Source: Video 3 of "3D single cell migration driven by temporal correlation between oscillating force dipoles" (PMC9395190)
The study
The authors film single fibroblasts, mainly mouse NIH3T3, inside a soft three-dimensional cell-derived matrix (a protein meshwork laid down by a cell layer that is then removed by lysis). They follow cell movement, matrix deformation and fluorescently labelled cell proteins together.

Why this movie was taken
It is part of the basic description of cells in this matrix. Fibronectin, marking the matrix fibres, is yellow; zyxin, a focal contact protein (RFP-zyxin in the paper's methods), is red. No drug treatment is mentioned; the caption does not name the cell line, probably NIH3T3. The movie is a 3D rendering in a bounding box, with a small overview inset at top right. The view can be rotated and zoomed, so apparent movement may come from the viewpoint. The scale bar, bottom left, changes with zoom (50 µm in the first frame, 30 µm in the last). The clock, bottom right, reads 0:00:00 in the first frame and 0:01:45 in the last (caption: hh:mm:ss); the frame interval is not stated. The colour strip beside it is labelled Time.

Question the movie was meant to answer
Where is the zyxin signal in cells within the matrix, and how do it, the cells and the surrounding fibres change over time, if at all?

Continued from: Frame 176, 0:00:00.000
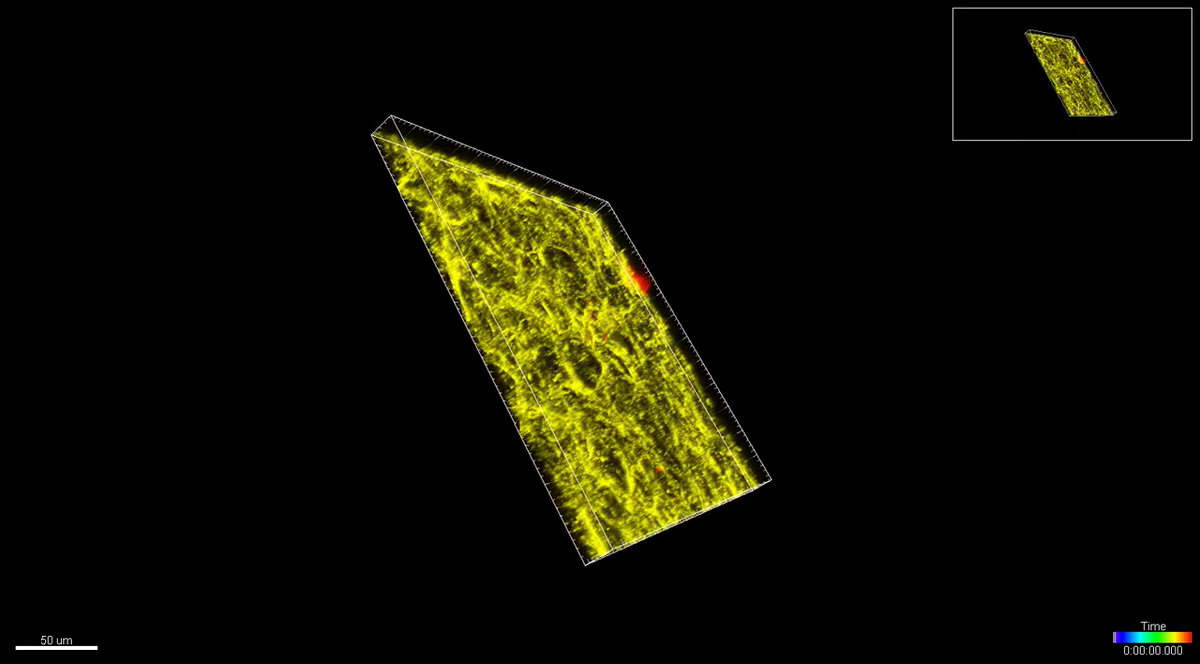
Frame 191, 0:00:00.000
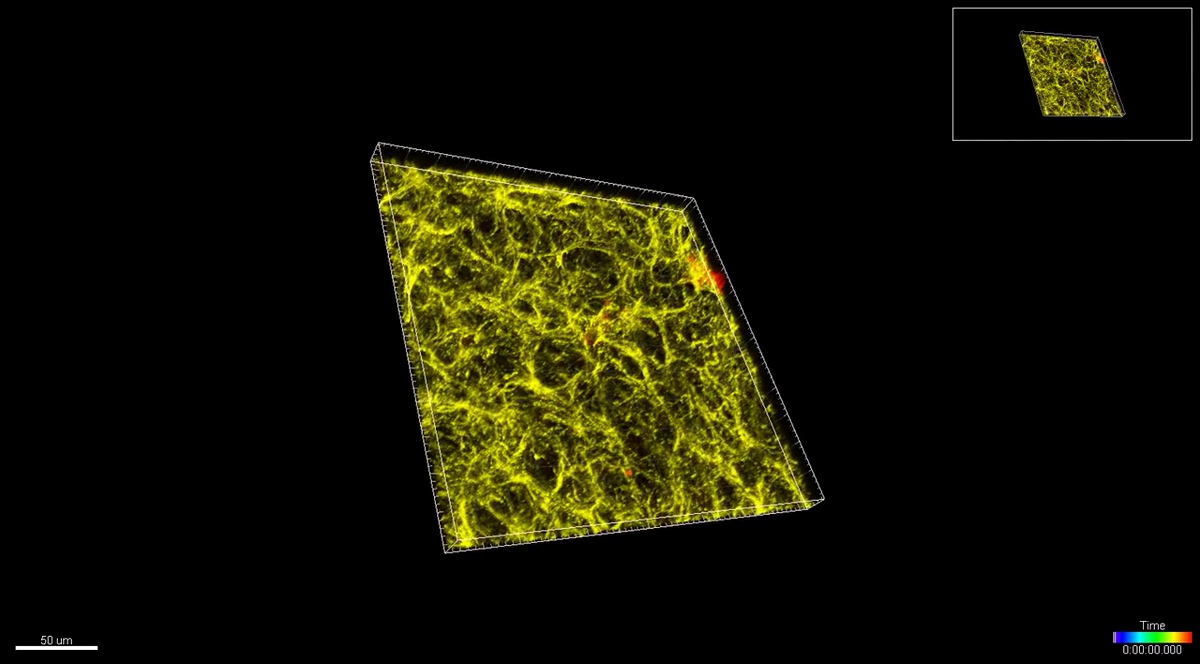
The fibroblasts are still at time zero, so neither cell has moved or remodelled a contact. The matrix gaps open only because the volume is turning back toward face-on.

The edge cell separates again into two parts: a zyxin mass almost free of fibronectin signal at the cut border and, just inward, a zone where zyxin and dense fibronectin overlap. That zone widens steadily as the view opens while the mass stays compact, supporting a thick body beside the fibres with an adhesive region among them. Only the overlapping zone is a good candidate for force transfer.

The central cell's zyxin resolves into small patches along the fibre tract bordering the rounded gaps. Thick fibres there could offer a fibroblast firm anchorage while the gap gives its body room, but this is a guess, since no cell outline is labelled. Traction remains untested.

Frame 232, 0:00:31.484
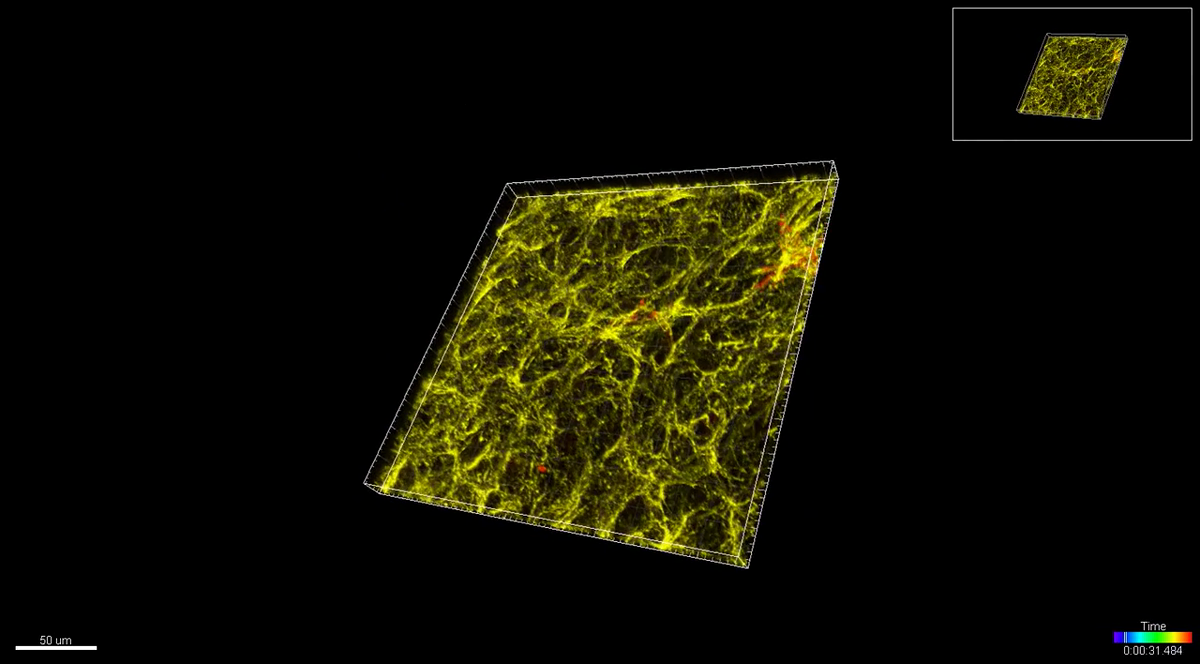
The fibroblasts now show their first changes over time. The clock stays at zero while the volume turns through face-on, then runs to 31 s over the last few views with little further rotation, so viewpoint explains little of what follows.

The edge cell's zyxin, until then a compact star over dense fibronectin, now lies in more separate streaks reaching along the cut border and inward. The fibres there look drawn out along similar directions. This fits a cell extending adhesive processes and pulling on the bundles they grip, although cell matter entering across the border could contribute.

The central cell's zyxin has withdrawn from its far end along the tract and now includes a thin patch inside the neighbouring gap, beside a fine strand that hangs into it. It has probably released contacts at its rear while pushing a protrusion into the gap. Just behind the retreating rear, fibronectin has gathered into a dense knot, probably fibres dragged inward. The isolated spot simply persists.

In cultured cells on flat surfaces, whole focal adhesions last roughly 20 to 90 minutes (PMC6639384), so this is unexpectedly fast for a clock in seconds. Traction and cell displacement are still hard to separate.

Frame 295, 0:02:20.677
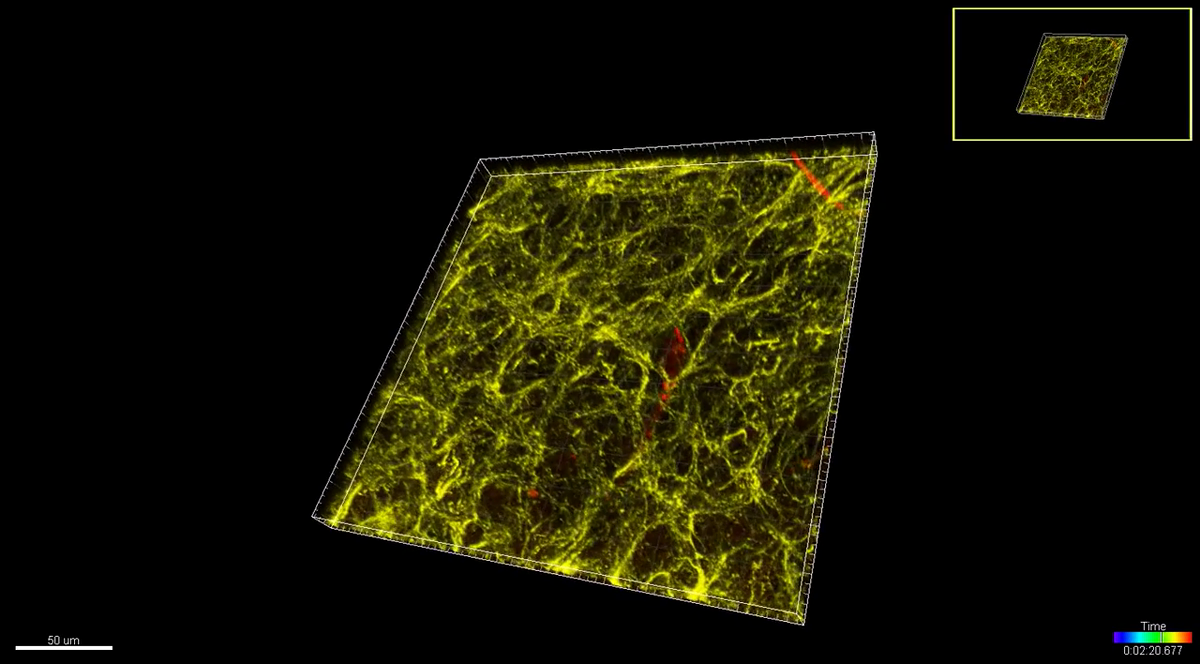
The central fibroblast leaves its old fibre tract and becomes polarised. Its zyxin withdraws from the tract into the neighbouring gap, forming a diffuse spindle, probably the cell body, while a thin process grows about 50 µm along another bundle. Brighter zyxin spots along it are probably focal contacts, and bright fibronectin at its tip may be under pull. By about 3:20 the body has shortened into a compact oval low in the gap, as expected of a rear following its front, while the knot of fibres at its old site remains.

The edge cell's zyxin narrows to a straight streak near the corner by about 2:20, then to a small patch at the border by about 3:20, so most of the cell has left the volume. The dense fibronectin beneath dims and opens into separate bundles. Released traction would do this, but bleaching and the cell's departure could contribute.

The clock reached 3:47 and then ran backward to 2:20. A third cell's process entered from the border between about 2:20 and 2:55, so its near-absence now is not retraction. Such movement is implausibly fast for fibroblasts, so the clock probably understates real time; its seconds may stand for minutes. In the authors' movie of an NIH3T3 cell timed in hours and minutes, the cell crosses about 80 µm of this matrix in a little over two hours.

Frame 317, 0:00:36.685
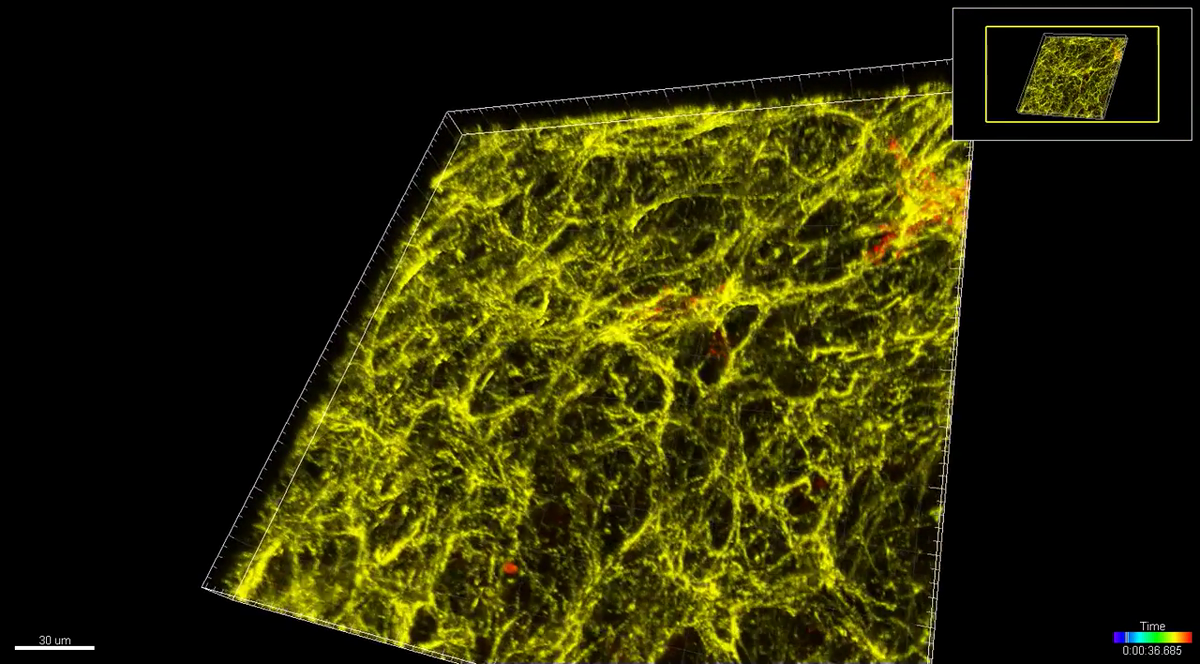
The fibroblasts are not rebuilding their old contacts: the recording is running backward, from 2:20 to 0:36, so the returning zyxin and re-densifying fibronectin are no new round of adhesion or contraction. Read forward, these time points show how each cell moves off.

The central cell overlaps its anchorages. Its body fills the gap and sends a process beyond it by about 1:11, while zyxin patches still line the old tract; these fade by about 2:03 as the process lengthens. The new process therefore begins before the tract is released, so the cell probably always keeps a grip.

The edge cell loses its inner zyxin arm first, by about 1:46, while the opposite arm extends to the border as a straight streak; the broad zyxin area then thins. That fits polarised migration out of the volume. The fibronectin beneath loosens as zyxin leaves, consistent with released traction, though departing cell and fibre displacement remain hard to separate.

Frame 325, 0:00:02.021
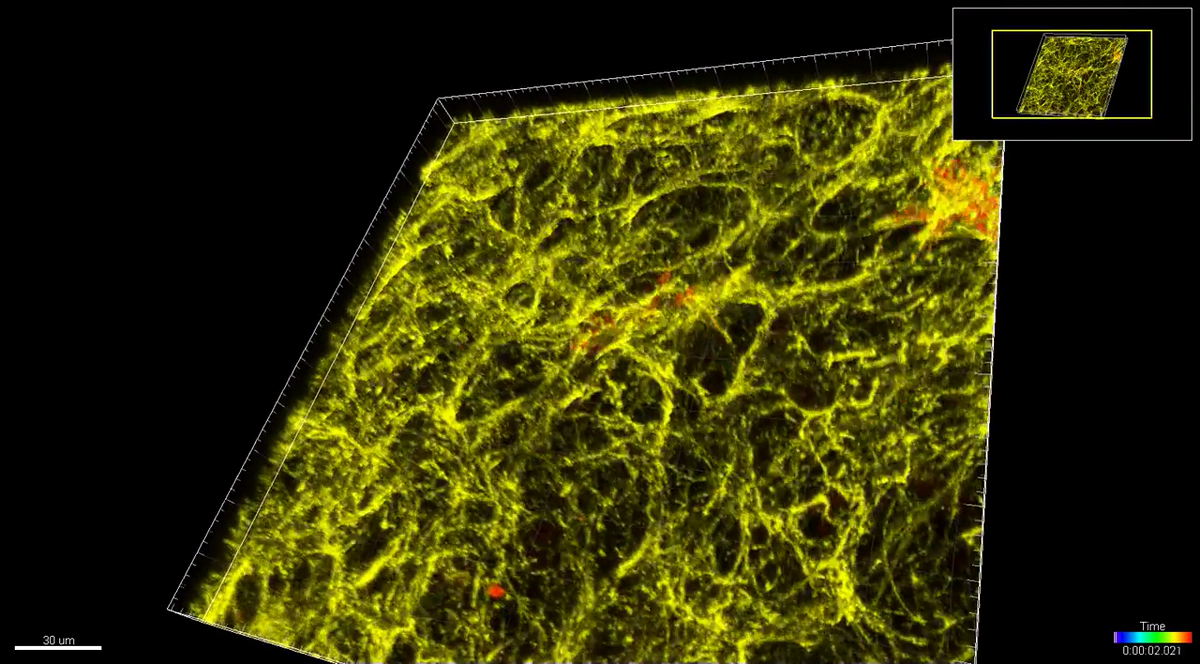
The cells are still being replayed in reverse, from 0:36 to 0:02, so zyxin leaving the gap is not retraction. Read forward, this stretch resolves the first remodelling into steps.

The central cell's zyxin leaves the far end of the tract gradually, its rear edge advancing about 9 µm by 0:19 and farther by 0:25. A faint thread of zyxin is already visible in the gap by about 0:19, along a fine strand that hangs into it, and it strengthens to 0:36. Rear withdrawal and the new process therefore overlap, though the tract stays partly gripped. By about 0:25 fibronectin beside the retreating rear has gathered into a bright knot, probably fibres drawn in by the cell.

The edge cell starts as a compact zyxin cluster with one inward streak. That streak gives way to an arm angled toward the central tract, and an opposite arm is lengthening by about 0:25. Fibronectin bundles spread in similar directions, which favours traction. The isolated spot stays put against the matrix, so the two channels remain aligned, but that cannot exclude the whole field shifting together. Cell movement beneath the signal remains an alternative.

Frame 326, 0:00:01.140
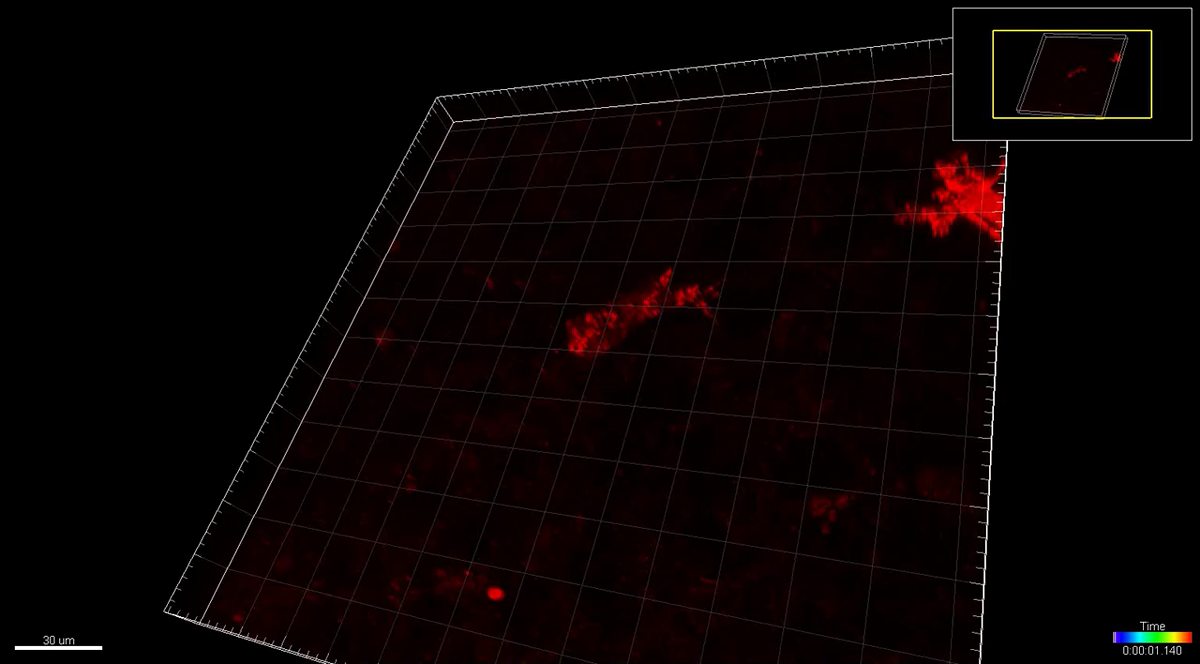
The fibroblasts have barely moved in time; the fibronectin channel has been switched off, so the matrix has not been lost and the zyxin is simply unmasked, not newly recruited.

The central cell proves to be one continuous, elongated fibroblast about 50 µm long. Dense zyxin clusters crowd its broad end, and weaker, diffuse signal joins them to a narrower, forked end. The clusters are probably focal contacts and the haze cytoplasmic zyxin. Many small contacts would spread the load over many fibres and could be released piecemeal. This corrects my picture of isolated patches at two ends: overlying fibronectin hid the middle, so some apparent zyxin losses along the tract may also have been masking.

The edge cell's streaks are short arms joined to a bright central mass cut by the border, fitting a multipolar cell before it polarises. Faint spots elsewhere could be dim cells, debris or background. Without fibres, this view cannot test traction, but later zyxin changes will be easier to trust.

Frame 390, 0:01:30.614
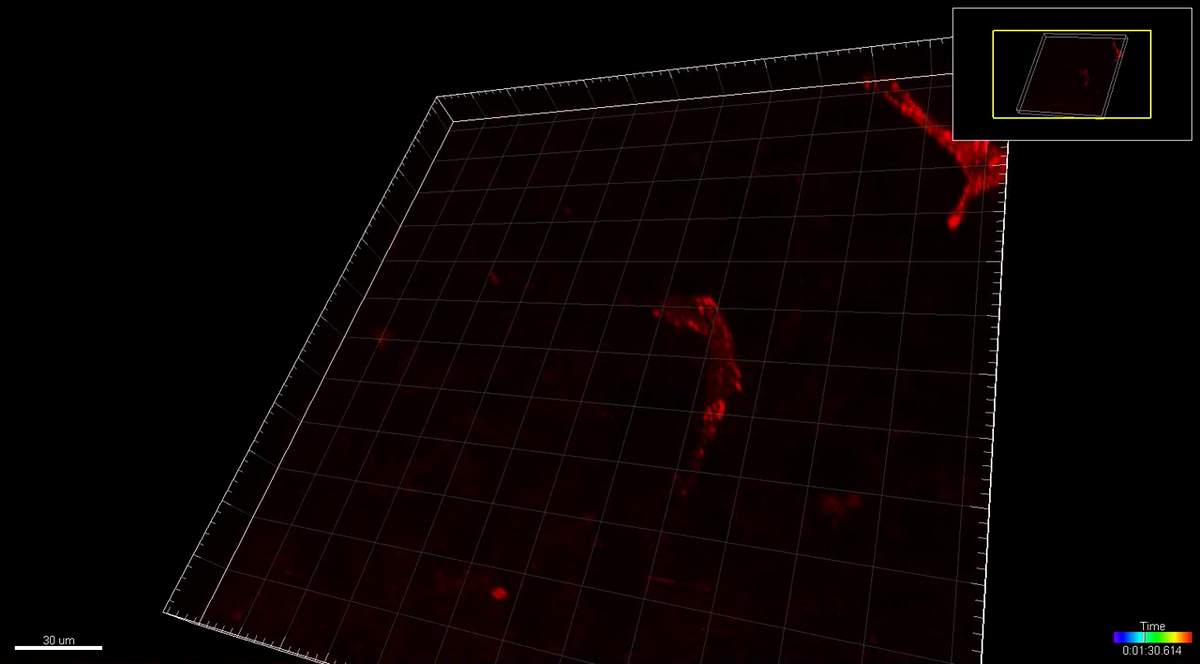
The central fibroblast is turning a corner by choosing between protrusions. One prong of its forked end, short at first, grows into the gap by about 0:16, lengthens by 0:31, then widens with zyxin clusters at its split tip. The competing prong also extends until about 0:22, then shrinks away by about 1:00. The old broad end does not wait for this: it dims and draws in from the first seconds, advancing roughly 30 µm. Zyxin stays near the fork, now the bend, so contacts there probably let the cell pull its rear around a retained anchorage.

The edge cell makes a similar choice. Opposing arms lengthen together until about 0:46. The inward arm then loses side branches and thins, keeps its length until about 1:18, and shortens to a blunt stub, while the other keeps extending. Lost adhesion at the weaker arm followed by actomyosin contraction would explain this.

The isolated spot also dims, so bleaching probably adds to the fading; changes in cell shape are therefore stronger evidence of contact turnover than brightness.

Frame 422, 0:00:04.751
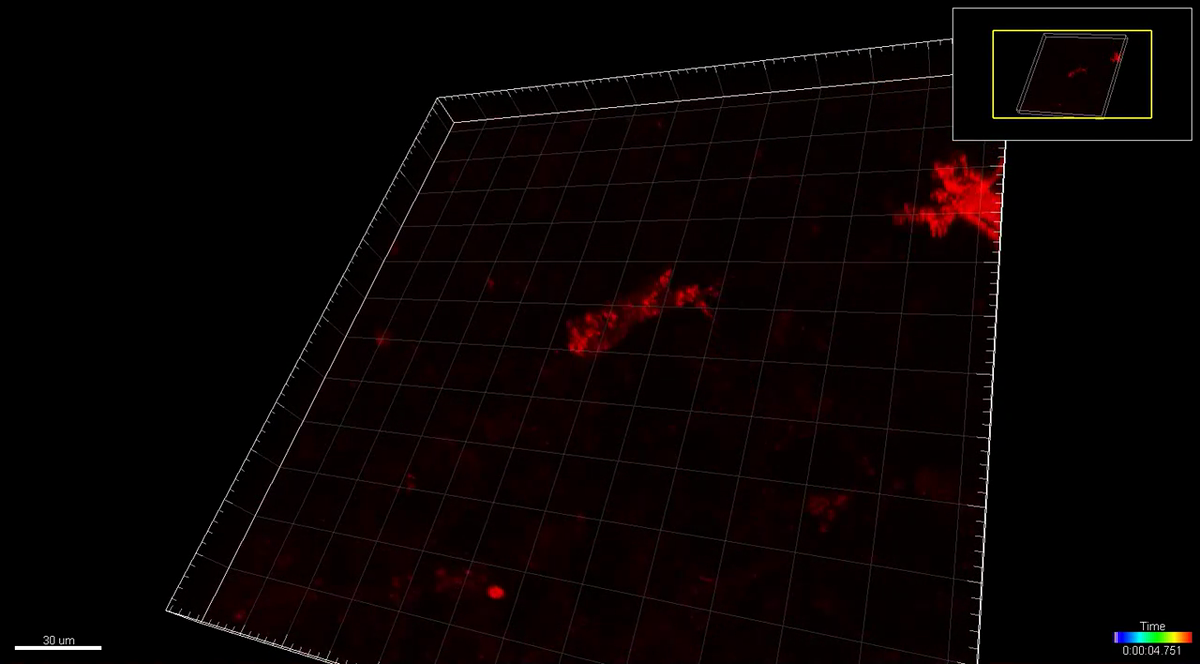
The fibroblasts are not re-forming their old shape: the clock runs on to 1:44 and then back to 0:04, so the returning broad end is the same migration in reverse.

Read forward, the central cell's rear draws in roughly 15 µm by 0:27, while the winning prong is still short, then slows after about 0:55 as that prong lengthens. From about 0:27 the bend stays within a few micrometres, and from about 0:55 a zyxin cluster farther along holds position as the tip advances past it. Contacts anchored to matrix fibres would behave this way, letting contraction move the cell around them.

The edge cell first spreads several zyxin streaks as two fans. The inward fan becomes two strands by 0:55 and one by 1:18. That strand withdraws by 1:27, regrows about 10 µm by 1:38 with a bright zyxin tip, then collapses to a stub by 1:41, as if it tried to re-anchor and failed.

The isolated spot brightens during rewind, supporting bleaching. It also shifts about 3 µm and returns, so the matrix holding it may itself be moving.

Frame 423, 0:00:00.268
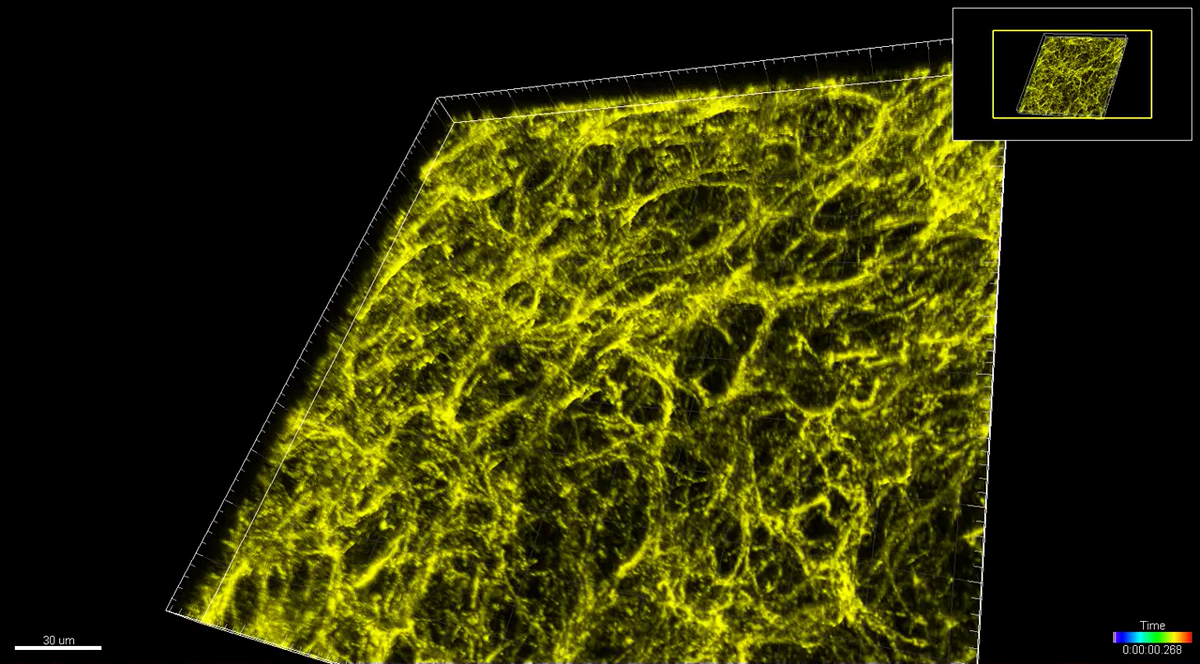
The fibroblasts have hardly had time to change: the clock has run back from 4.8 to 0.3 s, and the zyxin channel has been swapped for fibronectin. The cells are hidden, not gone, and this is effectively the matrix at the start of the recording.

Because the viewpoint is unchanged, cell and matrix can be matched directly. The central cell's position coincides with a thick fibronectin tract that continues beyond its forked end. One prong lies at the root of a fine strand that hangs from the tract into the rounded gap, whose far rim is a stout bundle, so the cell probably starts with fibres along its body, a thin guide into the gap and a firm rim ahead. Where the edge cell lay, fibronectin is dense even without zyxin over it, so that density is not produced by overlapping signals. Prior inward pulling could explain it, but so could settling on an already dense patch, or matrix deposited by the cell.

Fibronectin alone now offers a cleaner test: released traction should let these fibres shift as the cells leave.

